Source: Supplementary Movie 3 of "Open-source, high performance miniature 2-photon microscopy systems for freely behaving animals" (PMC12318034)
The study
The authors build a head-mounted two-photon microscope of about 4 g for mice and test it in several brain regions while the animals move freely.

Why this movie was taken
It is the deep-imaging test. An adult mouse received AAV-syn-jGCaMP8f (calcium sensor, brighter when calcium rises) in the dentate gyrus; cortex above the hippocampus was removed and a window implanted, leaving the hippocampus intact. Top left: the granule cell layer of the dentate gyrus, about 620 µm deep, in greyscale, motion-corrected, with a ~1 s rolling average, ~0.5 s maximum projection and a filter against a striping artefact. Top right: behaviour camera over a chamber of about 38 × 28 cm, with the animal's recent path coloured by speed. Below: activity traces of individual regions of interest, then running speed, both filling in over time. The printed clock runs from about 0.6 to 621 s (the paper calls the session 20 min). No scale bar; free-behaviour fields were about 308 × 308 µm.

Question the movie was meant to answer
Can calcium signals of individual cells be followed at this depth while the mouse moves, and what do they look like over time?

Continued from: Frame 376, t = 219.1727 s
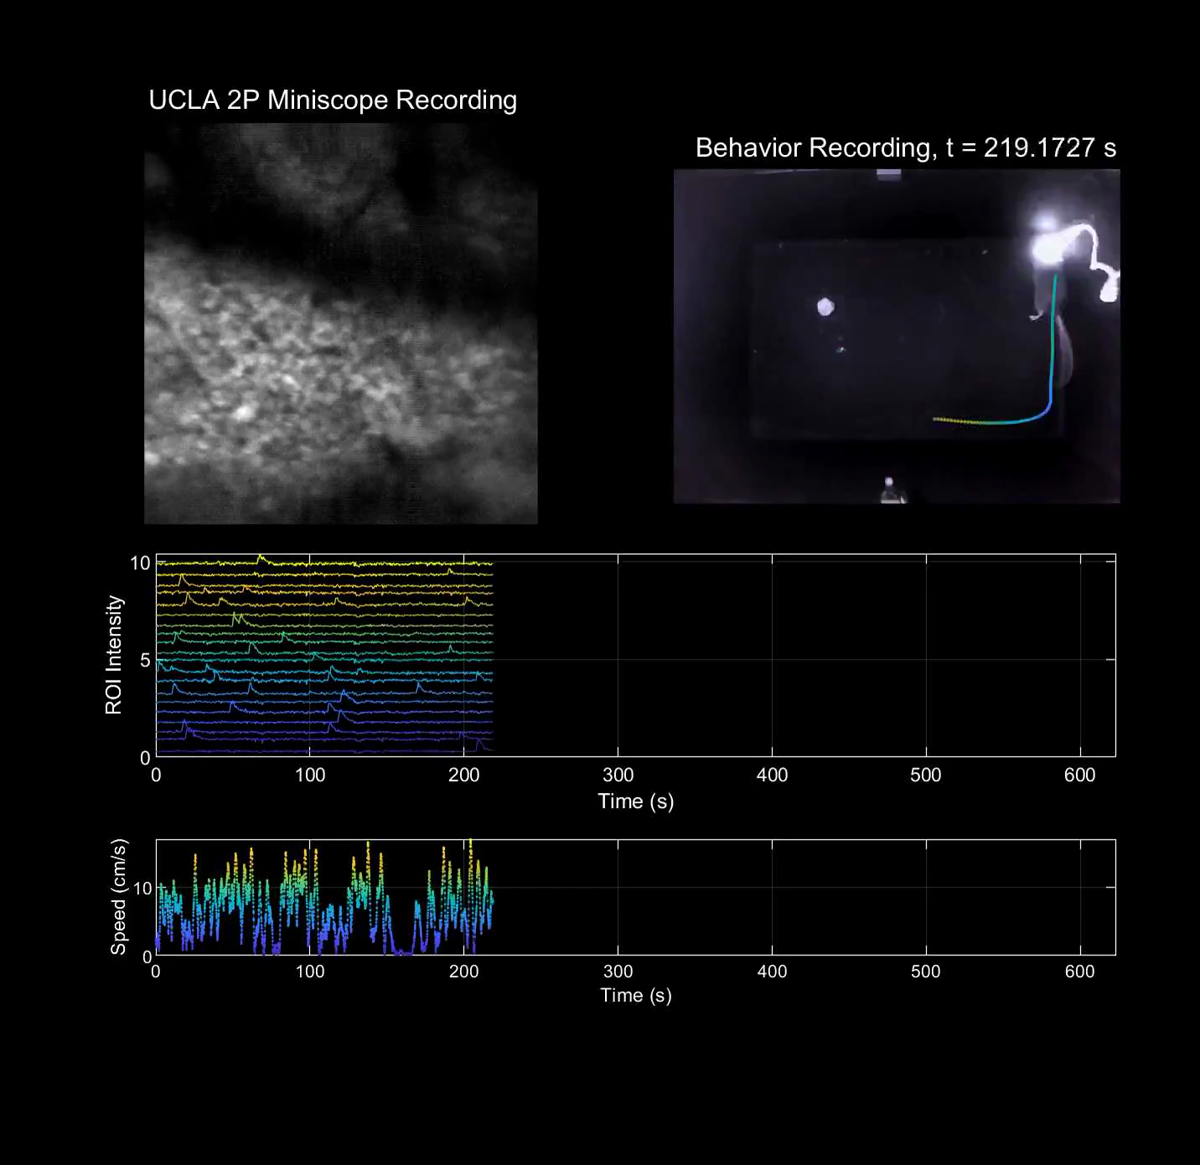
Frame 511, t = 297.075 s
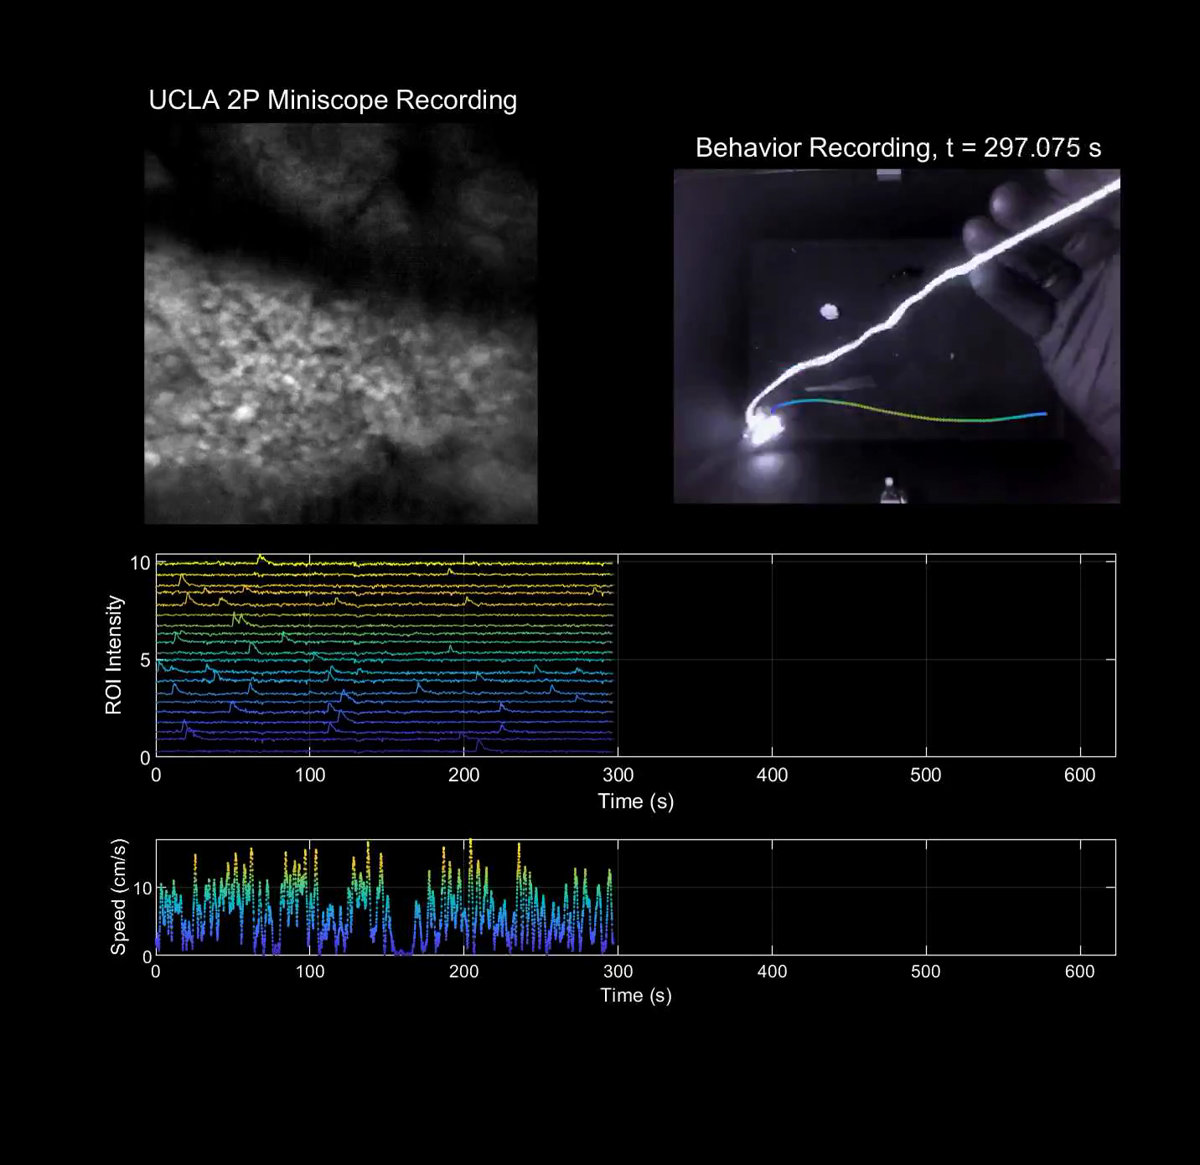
Sparse firing continues in the granule cell layer, now carried by cells that have fired before. About seven transients appear in six traces: two together near 225 s, then singles near 247 and 257 s, two near 274 s and one near 285 s. None of the flat traces joins in. The pair at 225 s also rose together near 113 s, yet each had fired alone earlier, so simple signal overlap is unlikely to explain the match. Shared entorhinal input or common release from inhibition could, but two coincidences may be chance. The repeat firing probably reflects unequal excitability or input among the cells.

The mouse keeps moving, mostly below 12 cm/s, and its fastest run, near 236 s, brings no clear onset. The cell active near 285 s fires around a visit to one corner, but shows no clear rise on the return near 297 s, weak evidence against corner location alone driving it. The layer remains in register.

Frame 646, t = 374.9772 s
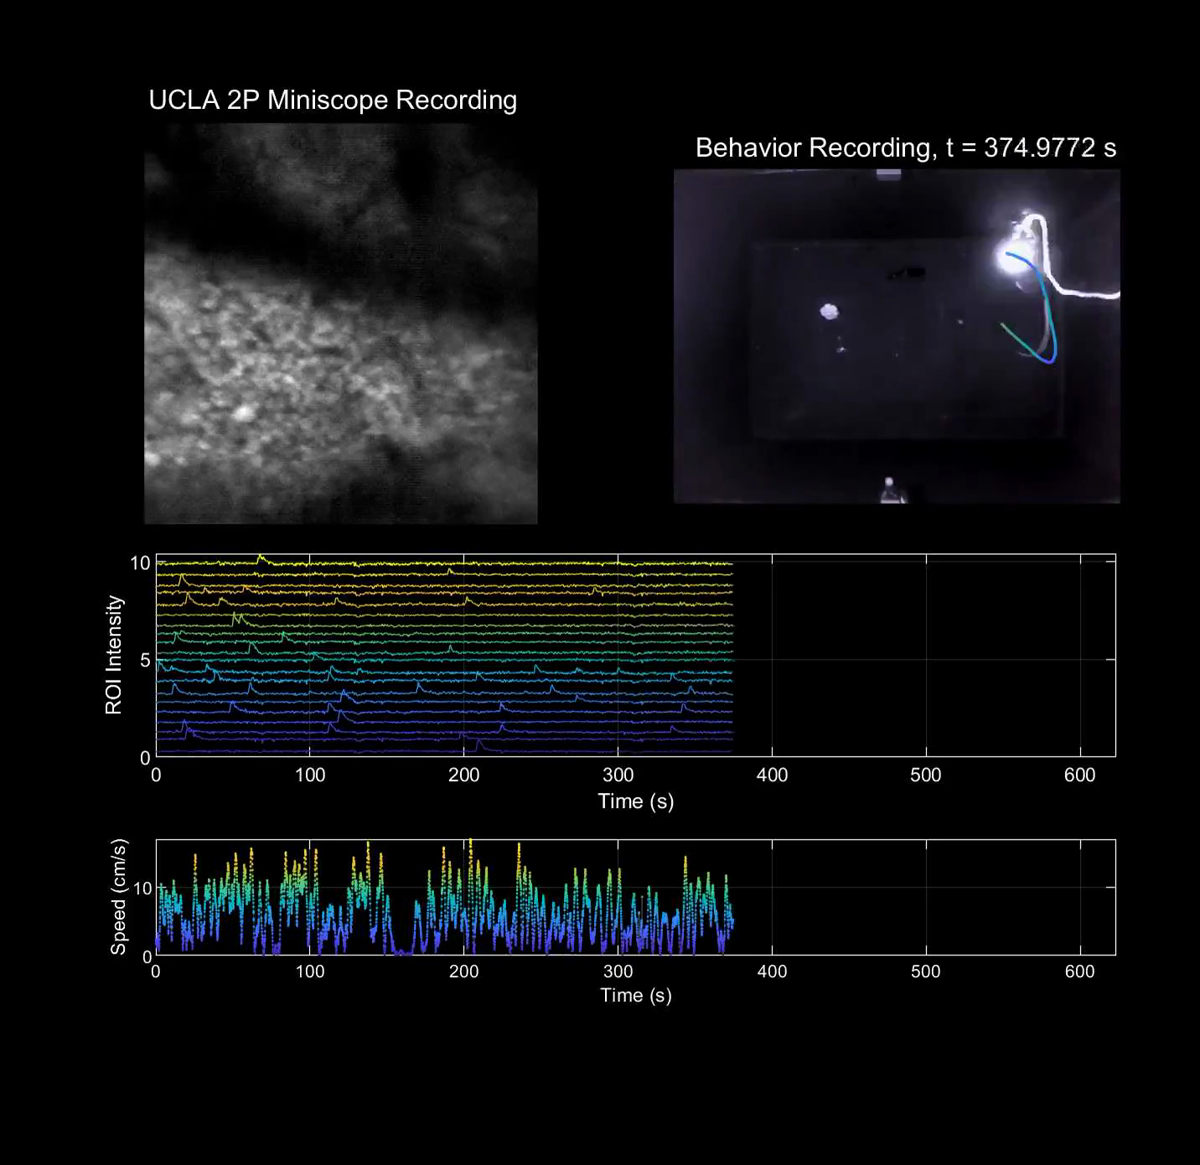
After about half a minute without a clear event, a small group of granule-layer neurons fires, and all of them have fired before. The quiet starts after one often-active cell gives a small, brief transient near 300 s, during a fast run. Near 309-315 s the whole layer dims by up to about a quarter and many traces dip, probably a short focus shift, so a very small event there could be hidden. Two cells then rise together near 335 s, followed by one near 342 s and another near 347 s; the traces stay flat after they recover.

The first three belong together: the pair near 335 s and the cell near 342 s all rose near 113 s as well. The two of them that also fired together near 225 s are now about 7 s apart. This weakens tight pairing but suggests a set of cells recruited in the same episodes, perhaps by shared slow drive such as entorhinal input or arousal. Chance among unusually excitable cells remains possible.

The first pair fires around a slow visit to a corner, the third cell near the interval's fastest run (about 14 cm/s), and the fourth as the mouse reaches the opposite side. No single place or speed explains the group, though each cell could have its own tuning. Tether handling near 324 s brings no clear onset, and the somata return to register after the dip.

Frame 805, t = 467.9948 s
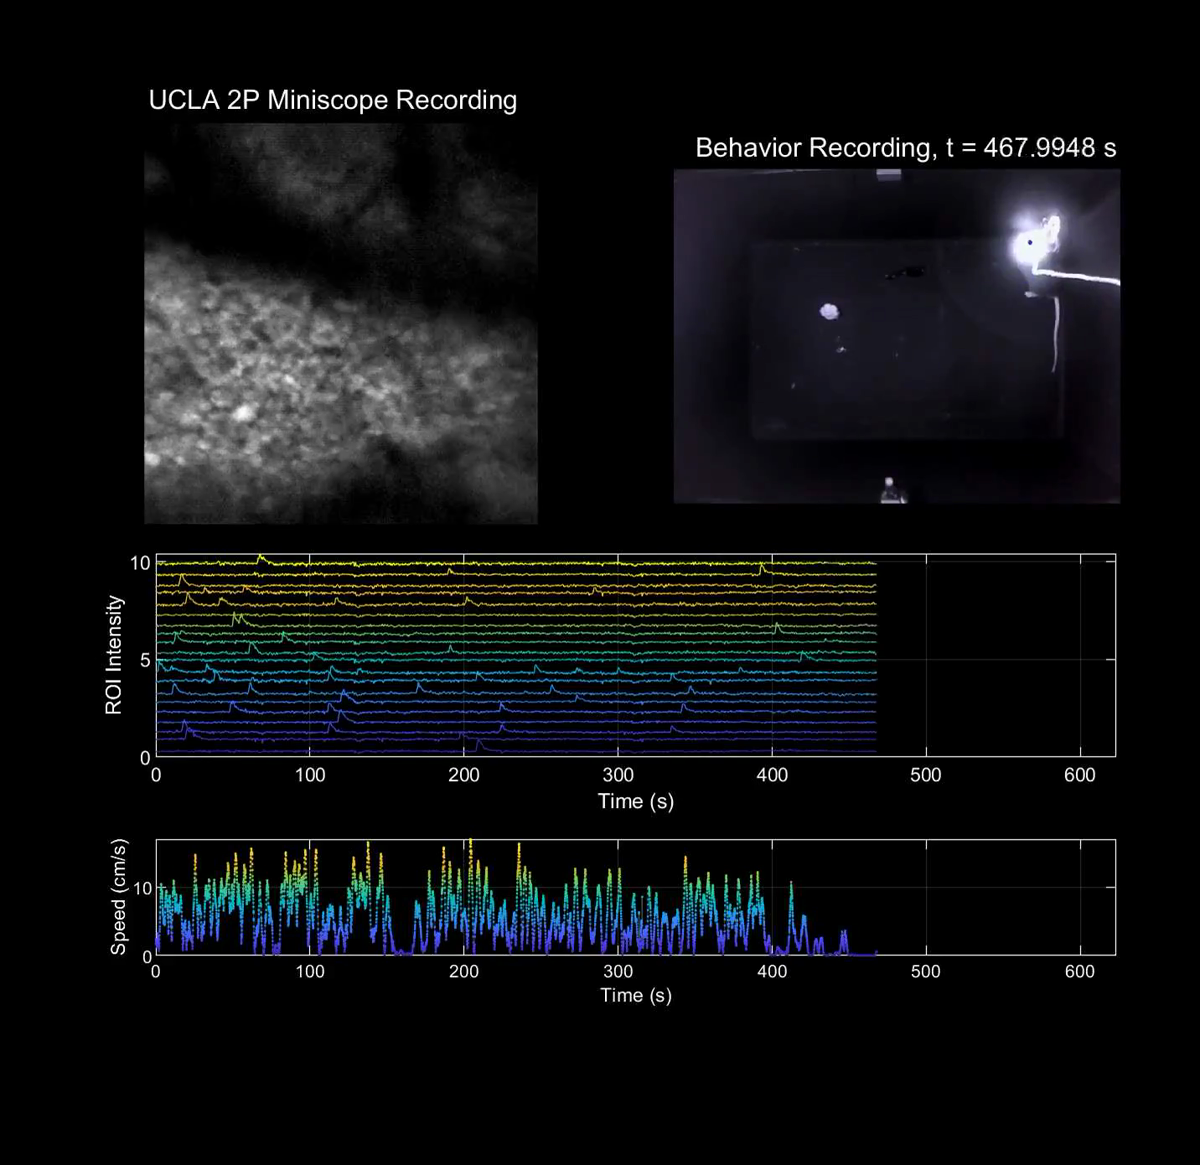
The granule cell layer grows quiet as the mouse stops exploring, but the firing does not simply track locomotion. After a small rise near 380 s, one cell fires strongly near 393 s, around the end of the last fast run. A second fires near 403 s while the mouse is almost still, and a third near 420 s during a brief, slower excursion. From about 425 s the mouse settles in one corner, moving only slightly, and no plotted cell shows another clear transient.

The event near 403 s shows that a cell can fire with almost no running. The long silence, like the pause near 153-167 s, fits weaker entorhinal drive or stronger inhibition during this rest, but that is not a general rule: in head-fixed mice, granule cells fired about as often when immobile as when running, and synchronous events came mainly during immobility (PMC7987346). Dentate spikes also occur at rest, but these averaged signals cannot identify them, nor show whether the mouse is asleep.

Two of the larger events come from cells last clearly active near 190 and 104 s. The one near 403 s comes from a cell at the lower edge of the band that had given no clear transient before. Long-quiet and apparently silent cells thus remain recruitable. The somata stay in register.

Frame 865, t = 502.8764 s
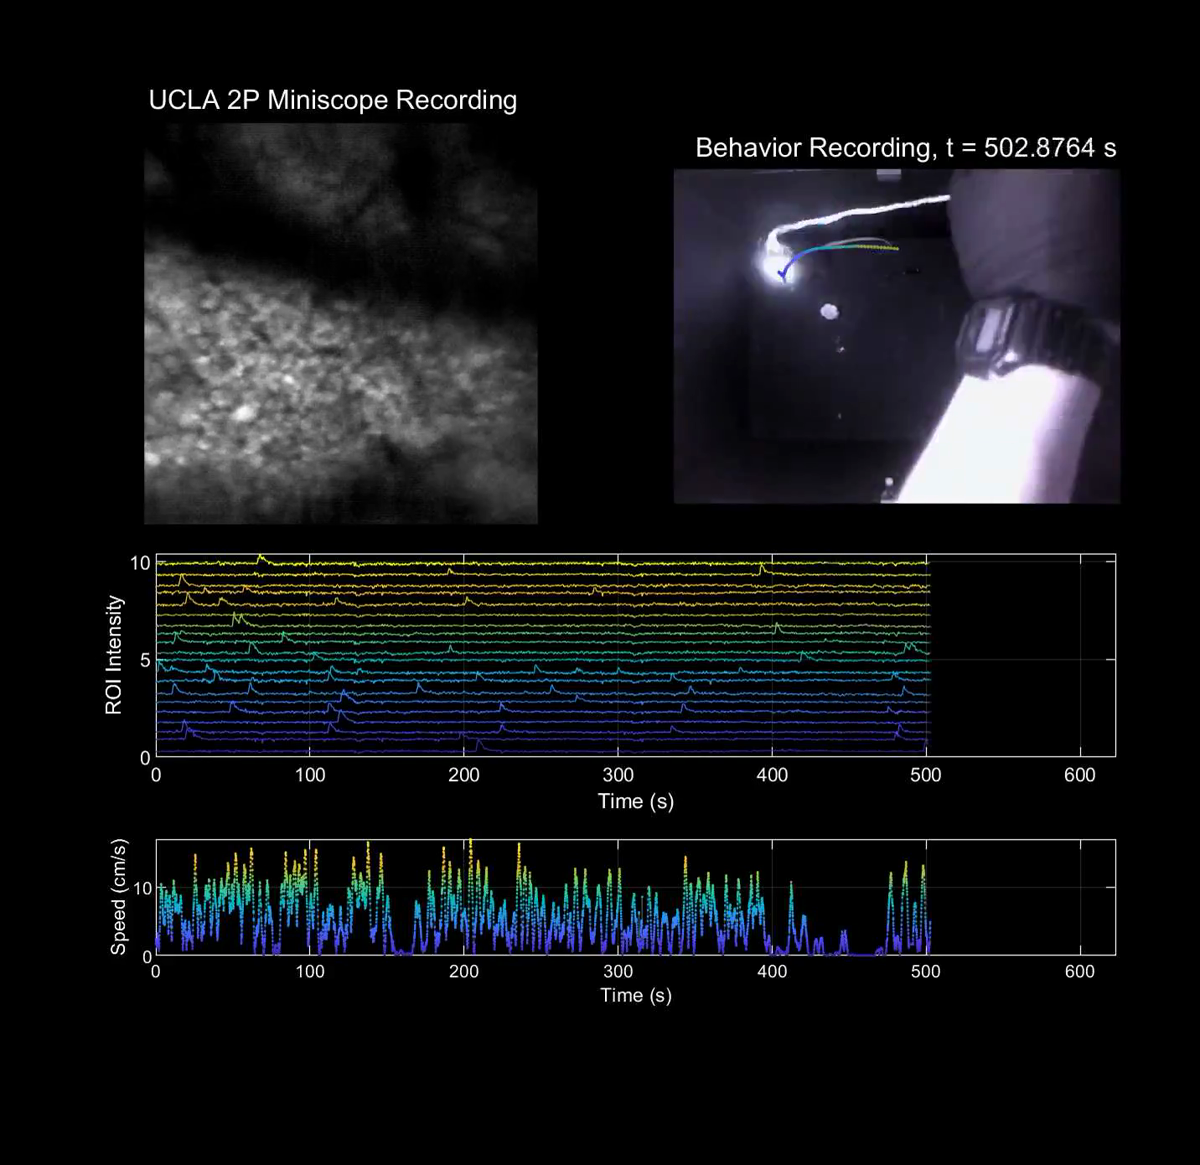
After about 50 s of rest, the granule cell layer becomes active again as the mouse leaves its corner. Six plotted cells fire between roughly 475 and 490 s: four in a staggered group near 475-482 s, during and just after the first run across the chamber, then two more around the next run near 487 s, one of them with a double peak. All have fired before. The first group includes the three cells that rose together near 113 s and again within about 8 s of one another near 335-342 s. This third joint appearance makes a recurring set more likely than chance, although shared behaviour could produce it without direct coupling.

This second rest-to-movement switch strengthens the link with behavioural state. Renewed entorhinal drive or arousal, relieving inhibition, probably recruits the most excitable cells. Tether handling overlaps the restart, but similar handling near 153-167 s, while the mouse stayed still, brought no clear firing in the plotted cells, so it is unlikely to suffice alone.

The mouse then repeats the crossing near 498 s at about 13 cm/s. This time only one plotted cell, the lowest trace, rises near 499 s, without an equivalent group. Running or that route alone therefore does not dictate firing. The somata remain in register.

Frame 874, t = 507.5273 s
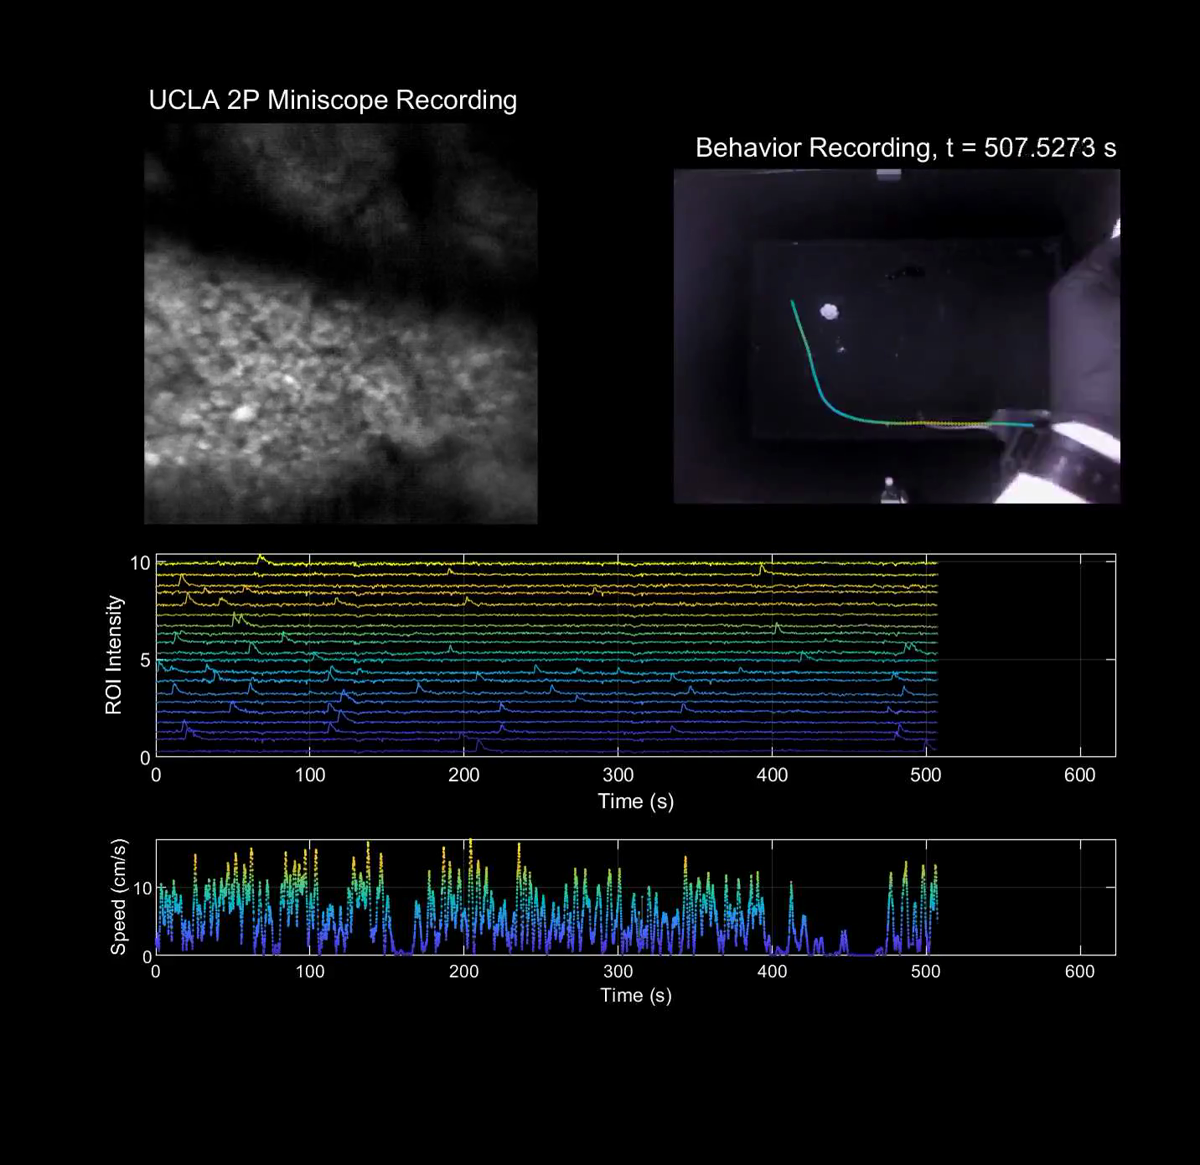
One granule-layer cell was recruited around the previous crossing: the lowest trace shows a clear transient near 499-500 s that is now falling, nearly as large as its event near 209 s. The event came as the mouse finished its fast run and slowed toward the corner. This cell was last clearly active near 209 s, so it probably stayed able to fire through almost five minutes of apparent silence, waiting for enough convergent entorhinal input to overcome local inhibition. Its decline over a few seconds is consistent with calcium clearance after a brief burst.

The mouse then runs down one side, slows through the next corner and accelerates to about 13 cm/s along the adjoining wall before slowing again. No plotted cell clearly starts a transient, despite new headings, fast running and a hand following the tether close by. That again argues against speed or handling alone as a sufficient drive, though five seconds is a short test. The somata stay in register and the standout cell remains bright.

